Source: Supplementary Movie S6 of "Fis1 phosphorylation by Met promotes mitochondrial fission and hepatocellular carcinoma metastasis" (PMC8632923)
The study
The authors work on human liver cancer cells and ask whether the receptor tyrosine kinase Met and the outer mitochondrial membrane protein Fis1 affect mitochondrial dynamics and cell movement.

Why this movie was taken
It is one of four matched movies of Huh7 cells lacking Fis1 (Fis1−/−) and given back empty vector, normal Fis1, Fis1 Y38E or Fis1 Y38F. This one is Y38E, in which tyrosine 38 is replaced by glutamate to mimic phosphorylation. Single greyscale panel, 512 by 512 pixels; the bright signal is labelled mitochondria. The label is not stated for this movie; the methods describe stable mCherry marking of mitochondria in Huh7 cells. Live imaging with a 100× oil objective. For fission movies the methods give one image every 15 s, 200 times, 7 slices over 3 µm; this file has 67 frames, so its frame interval is unsure, as is whether frames are single slices or projections. No clock or scale bar is visible.

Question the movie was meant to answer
What do the mitochondria look like in these cells, and how often, if at all, do single mitochondria divide during the recording?

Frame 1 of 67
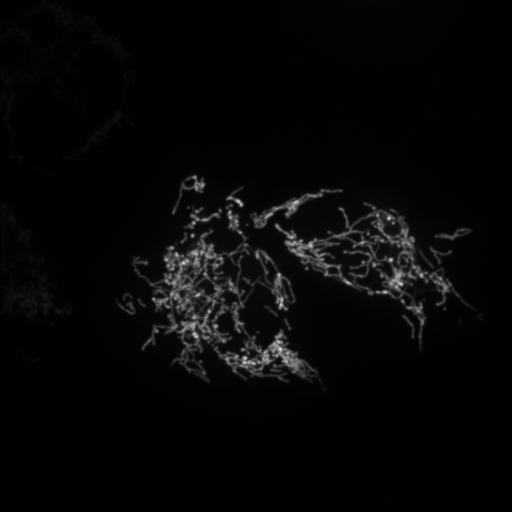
These are Huh7 liver cancer cells whose mitochondria form a population of tubules, constantly remodelled by opposing reactions. Mitofusins and OPA1 fuse the outer and inner membranes. Division usually starts where ER and actin pinch a tubule, and the GTPase Drp1 then assembles there and constricts it. Fis1, anchored in the outer membrane, is one proposed Drp1 receptor, though in many mammalian cells Mff and MiD49/51 do more of the recruiting. Here the cells' own Fis1 is gone and Y38E replaces it, its glutamate standing in for a phosphate on tyrosine 38. The movie tests whether that negative charge makes division frequent.

At the start, two well-marked cells, probably neighbours, hold a mixed population. One keeps long, branched tubules running toward its edges, while the other packs short rods, rings and bead-like pieces into a dense mass, with separate fragments at its periphery. Smooth dark areas among the mitochondria are probably nuclei. Fainter neighbours probably carry less marker or lie out of focus. The mitochondria are therefore neither fully fused nor fully fragmented. Beads could be division products, swollen stretches or tubules seen end-on, so only following single, isolated tubules will reveal division.

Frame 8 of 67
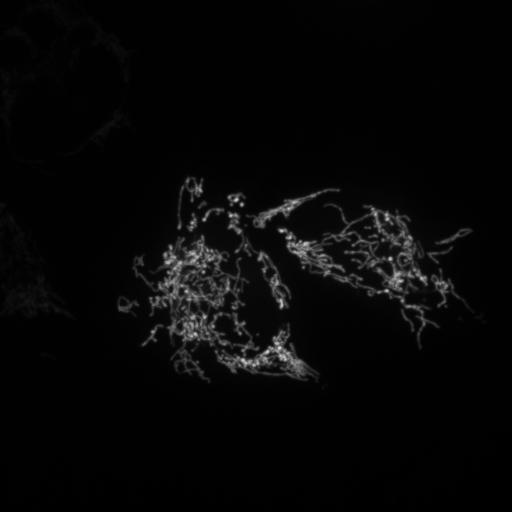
Motors and membrane remodelling are rearranging the mitochondria while both cells hold their overall layout. At the slender bundle beside the dark area in the left-hand cell, a mitochondrion draws out a very thin, straight tubule that is gone again a few frames later. Pulling by kinesin along a microtubule, followed by recoil, would explain this better than growth. In the right-hand cell, a side branch reaching over that cell's own smooth dark area lengthens and curls.

Division has three candidates, all in the left-hand cell. The forked tubule above the dark area joins the dense mass until frame 4, then its links are gone and stay gone. A thin tubule crossing the dark area lets go of the bundle, then loses its bend as a short free fragment that is seen for two frames and vanishes. On the cell's outer side, a tubule rooted in the dense mass lies free by frames 7 to 8. Drp1 could have cut each, though sliding apart or leaving focus could look the same. Division is therefore possible here, but not yet attributable to Y38E.

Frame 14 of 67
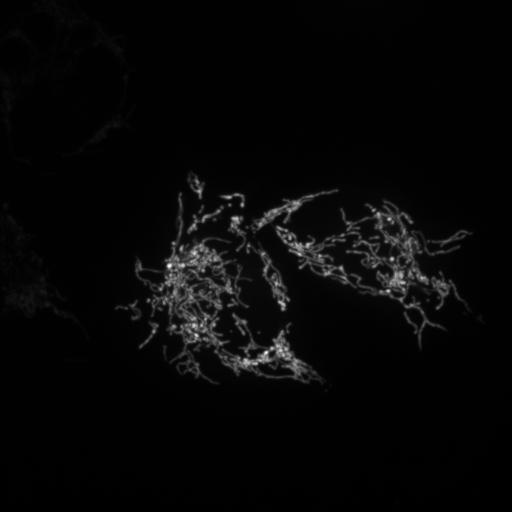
Division and its opposite both look plausible now, leaving the network no more fragmented overall. The clearest candidate for division is at the left-hand cell's upper edge, where a long tubule first arches into a small looped mitochondrion. The two part between frames 11 and 12 and a gap persists, while the tubule's other end reaches down to the dense mass. Drp1 scission would fit, but so would motors pulling apart two mitochondria that only touched. Above the dark area, the forked tubule also splits at its fork: one prong stays with the beads above it, the other with the slender bundle.

The arc of beads near the top of this cell becomes a smooth hooked tubule. The beads were therefore probably swellings along one mitochondrion, or pieces that fused, so beading alone is poor evidence of division. In the right-hand cell, the side branch over the dark area straightens and shortens, suggesting reversible transport, while a tubule from the main network reaches out to two isolated peripheral mitochondria and meets them, by fusion or mere overlap.

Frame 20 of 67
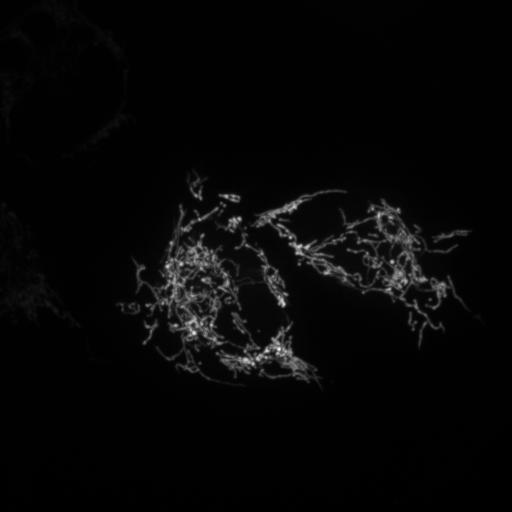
Joining and reshaping are now easier to see than division. The two prongs of the forked tubule, which had split apart at the fork, meet again early in the interval, and the thin link to the slender bundle thickens into a continuous strand. That suits fusion by mitofusins and OPA1, though renewed contact would look alike. The hooked mitochondrion near the top folds into a compact loop within one frame and stays folded, while the beaded tubule below it becomes a smoother rod.

Motors probably supply much of the other movement. A faint tubule gradually extends from the dense mass across the dark area, and in the last frame it overlaps a second one reaching out from the bundle, both probably passing over or under the nucleus. Another lengthens along the cell's lower edge.

Division remains uncertain. The gap between the edge tubule and looped mitochondrion persists, which strengthens lasting separation but not scission. In the right-hand cell, a short rod beside the lower tip crumples into an angled shape, but it was already a separate mitochondrion, and the branched tubule next to it stays continuous.

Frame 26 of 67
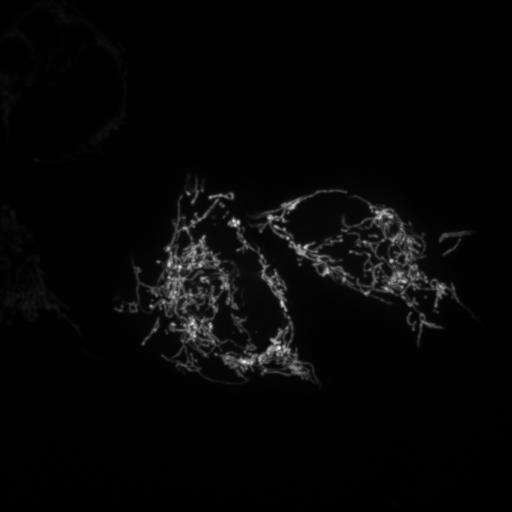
The left-hand cell is drawing its mitochondria into longer chains. The slender bundle narrows and stretches down beside the nucleus until a thin strand bridges to the lower mass, where a gap had been. At its other end, the forked tubule comes up against the bead cluster. Microtubule motors probably pulled these ends together; fusion may have followed, but contact alone could look the same. Meanwhile the two faint tubules over the dark area draw apart and fade, most likely by retracting or leaving focus. Near this cell's top, the compact loop opens into a rod with a ring at one end, and the smooth rod below swings up until its tip lies almost against it.

The best candidate for division so far is in the right-hand cell. The branched tubule at its lower tip, continuous until now, breaks from the network about halfway through, and a clear gap opens with both sides in focus. Drp1 scission fits, though a new thin tubule already spans the gap by the end. The peripheral mitochondrion that had joined the network also lies free again, then meets its looped neighbour. A tubule along this cell's upper edge stops just short of the long one there.

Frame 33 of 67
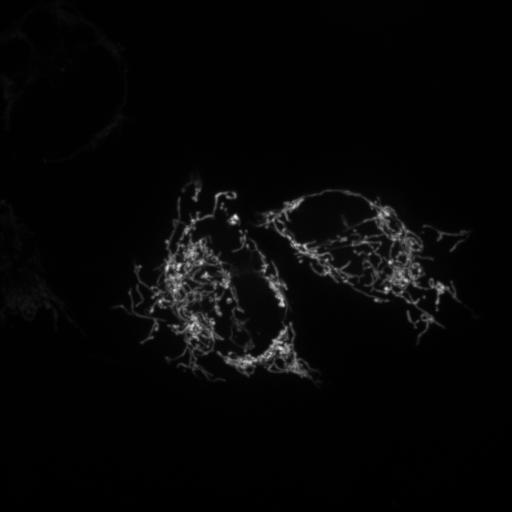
The left-hand cell's longer chain is coming apart while mitochondria elsewhere join, so the network is exchanging connections rather than steadily fragmenting. The strand bridging the slender bundle to the lower mass thins over the first few frames, then gives way to a gap with at most a faint thread by the end. The bundle's tip stays thick and blunt, which suits a stretched tubule recoiling, or an unfused contact slipping, as well as Drp1 scission. Higher up, the forked tubule leaves the bead cluster, which rounds into a compact ball, and its link to the bundle weakens too. The joining seen earlier was therefore mostly short-lived.

Near this cell's top, the smooth rod kinks upward, nearly touches the ring-ended mitochondrion twice, and is continuous with it only in the last frame, as one hook. Fusion is possible, but a single frame cannot tell it from contact. In the right-hand cell, the upper-edge tubules also meet, while thin, straight tubules now span the interior, probably drawn along microtubules. Clear division by Y38E remains unproven.

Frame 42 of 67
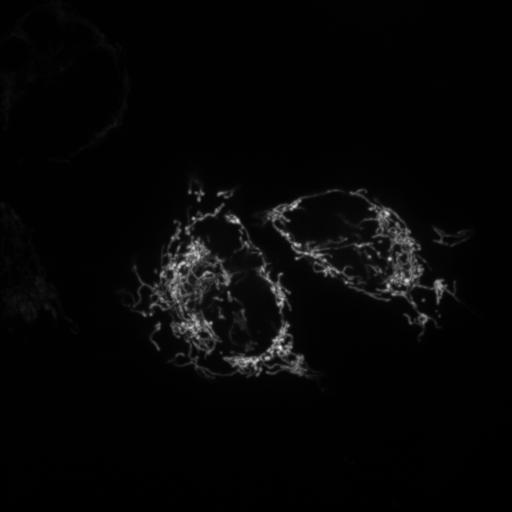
The hook at the top of the left-hand cell lasts only about a frame: the smooth rod lets go of the ring-ended mitochondrion at once, touches it again briefly midway, and lets go again. So brief a junction suits "kiss-and-run" fusion or an unfused contact better than division of one mitochondrion. The rod's tip then takes up a small two-beaded mitochondrion that had lain beside it, while the ring begins to blur out of focus.

On this cell's outer side, a curved rod parts from a long peripheral tubule, but it was already free before the two met. The peripheral tubule then touches the dense mass, comes away with a bright bead at its end, and the bead separates by frame 41: a small division candidate, or a fragment handed over.

Beside the nucleus, a thin tubule reconnects the slender bundle to the compact bead cluster. The bundle's lower end bridges to the lower mass, loses that link for a few frames, and regains a thin one. Motors probably brought these ends together; fusion is unproven. In the right-hand cell, an upper-edge tubule gains a curled free end, and one thin interior strand shortens or leaves focus.

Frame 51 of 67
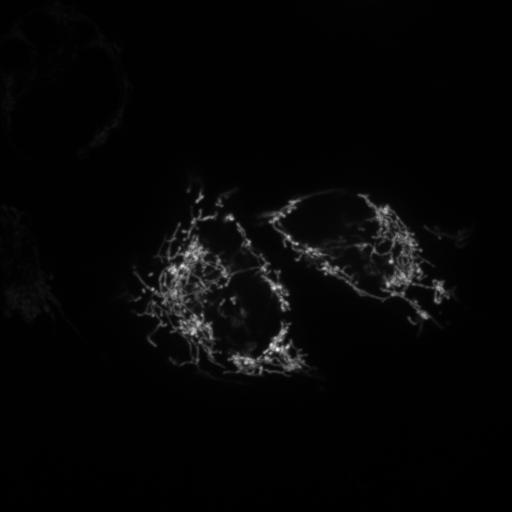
The left-hand cell is breaking and remaking its nucleus-flanking chain, which suggests repeated exchange at the same places rather than progressive fragmentation. The link between the slender bundle and the lower mass thins again and gives way about halfway through, and the gap then widens. Tension, Drp1 scission or release of an unfused contact could each explain this. At the cell's top, the two-beaded piece lately taken up by the smooth rod narrows at its base and comes off again within about three frames, which looks like division but returns a piece that was separate before. The shortened rod swings over to meet the bead cluster, holds a beaded arch for several frames, then parts from it by the end.

Meanwhile, a faint tubule spanning the dark area becomes a distinct bridge from the dense mass to the bundle, through transport, fusion or a shift in focus. The free rod at the outer side now reaches the main mass again. In the right-hand cell, the upper-edge tubule opens a gap, but its neighbouring stretch dims as well, so focus may account for it.

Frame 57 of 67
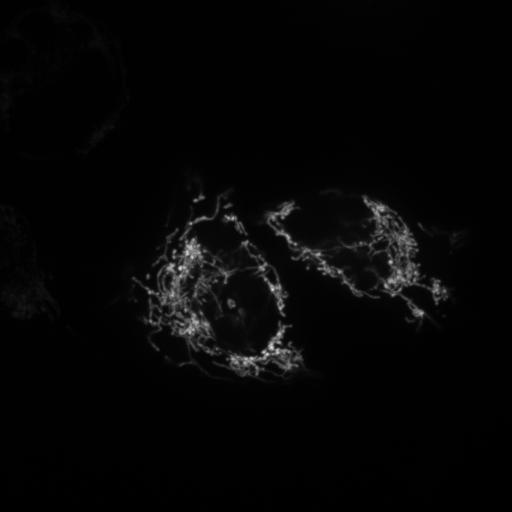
The right-hand cell now gives a good view of a mitochondrion coming apart. The thin strand along its upper edge, continuous with the bright stump for many frames, breaks beside that stump between frames 53 and 54. The stump then shortens and folds, while the strand's middle survives as a dimmer, out-of-focus fragment. A gap with pieces on both sides argues against focus loss alone; Drp1 scission, or rupture under tension with recoil, would fit.

The left-hand cell restores a connection while losing others. At its top, the smooth rod, having just left the bead cluster, meets the ring-ended piece within one frame, and together they smooth into one S-shaped mitochondrion. Persistence and smoothing favour fusion this time. A short side branch there then comes off as a separate rod, but it is the two-beaded piece that has already joined and left its neighbours, so this is weak evidence of division. Just below, the bead chain parts from the slender bundle, whose lower tip thins and extends without bridging the lower mass. The bridge across the dark area persists, while two pieces over it give way to one ring, through fusion or turning.

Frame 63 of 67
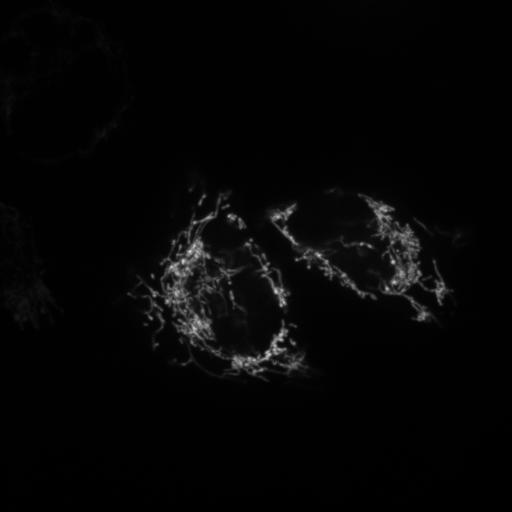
The left-hand cell undoes the bridge across its dark area. The bridge thins near its middle, then shows a clear gap by frame 60, with both stumps still visible and facing each other. That argues against simple focus loss and suits Drp1 scission, although tension or release of an unfused end contact remains possible because the bridge formed only recently. The stump on the dense-mass side then lengthens again, pointing past the old partner toward a higher part of the bundle, which suggests that a motor is pulling it along a microtubule.

At this cell's top, the bead cluster splits into two pieces, which stay close together. The S-shaped mitochondrion remains intact, and its former side rod brushes it once without rejoining. Over the dark area, the ring narrows and becomes a thin tubule, probably by opening or turning.

In the right-hand cell, the interior tubule, joined to the dense mass until now, ends this interval detached, another candidate but seen too briefly to judge. The fragment of the upper-edge strand stays isolated from its stump. Overall, separations are visible without progressive fragmentation.

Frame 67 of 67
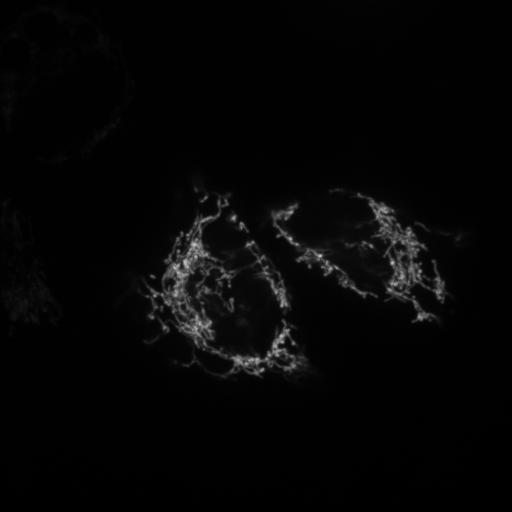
The left-hand cell ends the recording by rebuilding one connection and reusing another. The lengthening tubule from the dense mass reaches the slender bundle early in the interval and stays as a thin, continuous bridge. It joins at a higher place than before, while the old bundle-side stumps remain below it, so this looks like a new junction, by fusion or contact, rather than healing of the break. At the top, the small side rod swings back against the S-shaped mitochondrion and closes a small loop with it, so its separation was not lasting. The same tubule briefly touches the bead cluster and parts again, much as before. Over the dark area, the short rod folds into a hook that meets a tubule from the dense mass.

In the right-hand cell, the fragment of the upper-edge strand sharpens again, yet the gap to its old stump stays open, which strengthens breakage over focus loss. The interior tubule also stays detached, and it dims and looks broken.

Separations therefore recur: some are soon reversed and others last to the end, but neither cell fragments overall. Scission remains plausible but unproven, and only the matched movies could link it to Y38E.

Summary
Mitochondria in these two Huh7 cells form a network that motors probably pull along microtubules while connections are made and lost. The frame interval is unknown, and the matched movies opened differ in length, so times are frame numbers.

At frame 1 the cells hold long tubules, rods, rings and beads. By frames 12–20, the left-hand cell's edge tubule has parted from a looped mitochondrion, and beads near its top have become smooth tubules. Around frames 22–24, a branched tubule at the right-hand cell's lower tip breaks from the network, then is bridged again. From frames 25 to 51, the left-hand chain beside the nucleus joins and breaks repeatedly. A smooth rod touches the ring-ended mitochondrion briefly (33 and 38) and joins it lastingly by frame 55. The right-hand cell's upper-edge strand breaks between frames 53 and 54. A bridge across the left-hand dark area parts by frame 60, and a new one forms at a different spot by frame 64.

Connections therefore turn over without progressive fragmentation. Marker signal falls by about a quarter, and by a fifth in a faint neighbour, as bleaching would do.

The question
The movie answers this partly. It shows clearly what the mitochondria look like: mixed, branched and mobile, with tubules still present at frame 67. It does not give a reliable division rate. I followed about ten plausible separations, an informal tally rather than a count. The best are those of tubules that had long been continuous: the lower-tip branch (22–24), the upper-edge strand (53–54) and the interior tubule (62–63). The last two stay apart to the end. The left-hand edge tubule (11–12) was not seen to rejoin its loop. Many others, such as the smooth rod and the small side rod, only undo recent contacts. Some may be true Drp1 scission, while others may be released contacts or focus loss, and dense regions could hide more. Division therefore looks likely and occasional, but unproven. One or two cells per condition, without a clock, cannot show whether Y38E raises it. Human Fis1 can also block the fusion machinery (PMC6463211), so any Y38E effect might act on joining instead.

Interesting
1. The same sites break and rejoin, especially the nucleus-flanking chain and the left-hand cell's top (frames 11–67), and one small two-beaded piece joins and leaves its neighbours repeatedly. In HeLa cells and mouse fibroblasts, fusion and fission also tend to come in pairs, most often fission then fusion (PMC3359327), so this may be ordinary behaviour. It could equally be unfused contacts on shared tracks. I am confident of the recurrence, not the mechanism. Photoactivating matrix GFP in one partner would show whether contents mix; labelled Drp1 and ER would test scission.

2. The area spanned by sharp mitochondria shrinks by roughly a fifth in both cells (frame 1 versus 67). Part is real inward movement, because the right-hand cell's lower tip draws in while in focus. Part is mitochondria leaving the focal plane: those at that cell's far edge and over both dark areas blur in place. Axial drift, or cells retracting and rounding, could each explain this. I am confident of both components, not the cause. Full-depth stacks with a membrane marker, at lower light doses, would separate them.

3. Thin tubules cross the left-hand dark area, and one bridge persists from about frame 44 to 59. They may run over or under the nucleus on microtubules, perhaps linking distant mitochondria. I am confident of the crossing, but not of the nucleus or continuity. Nuclear and tubulin labels plus photobleaching would test this.

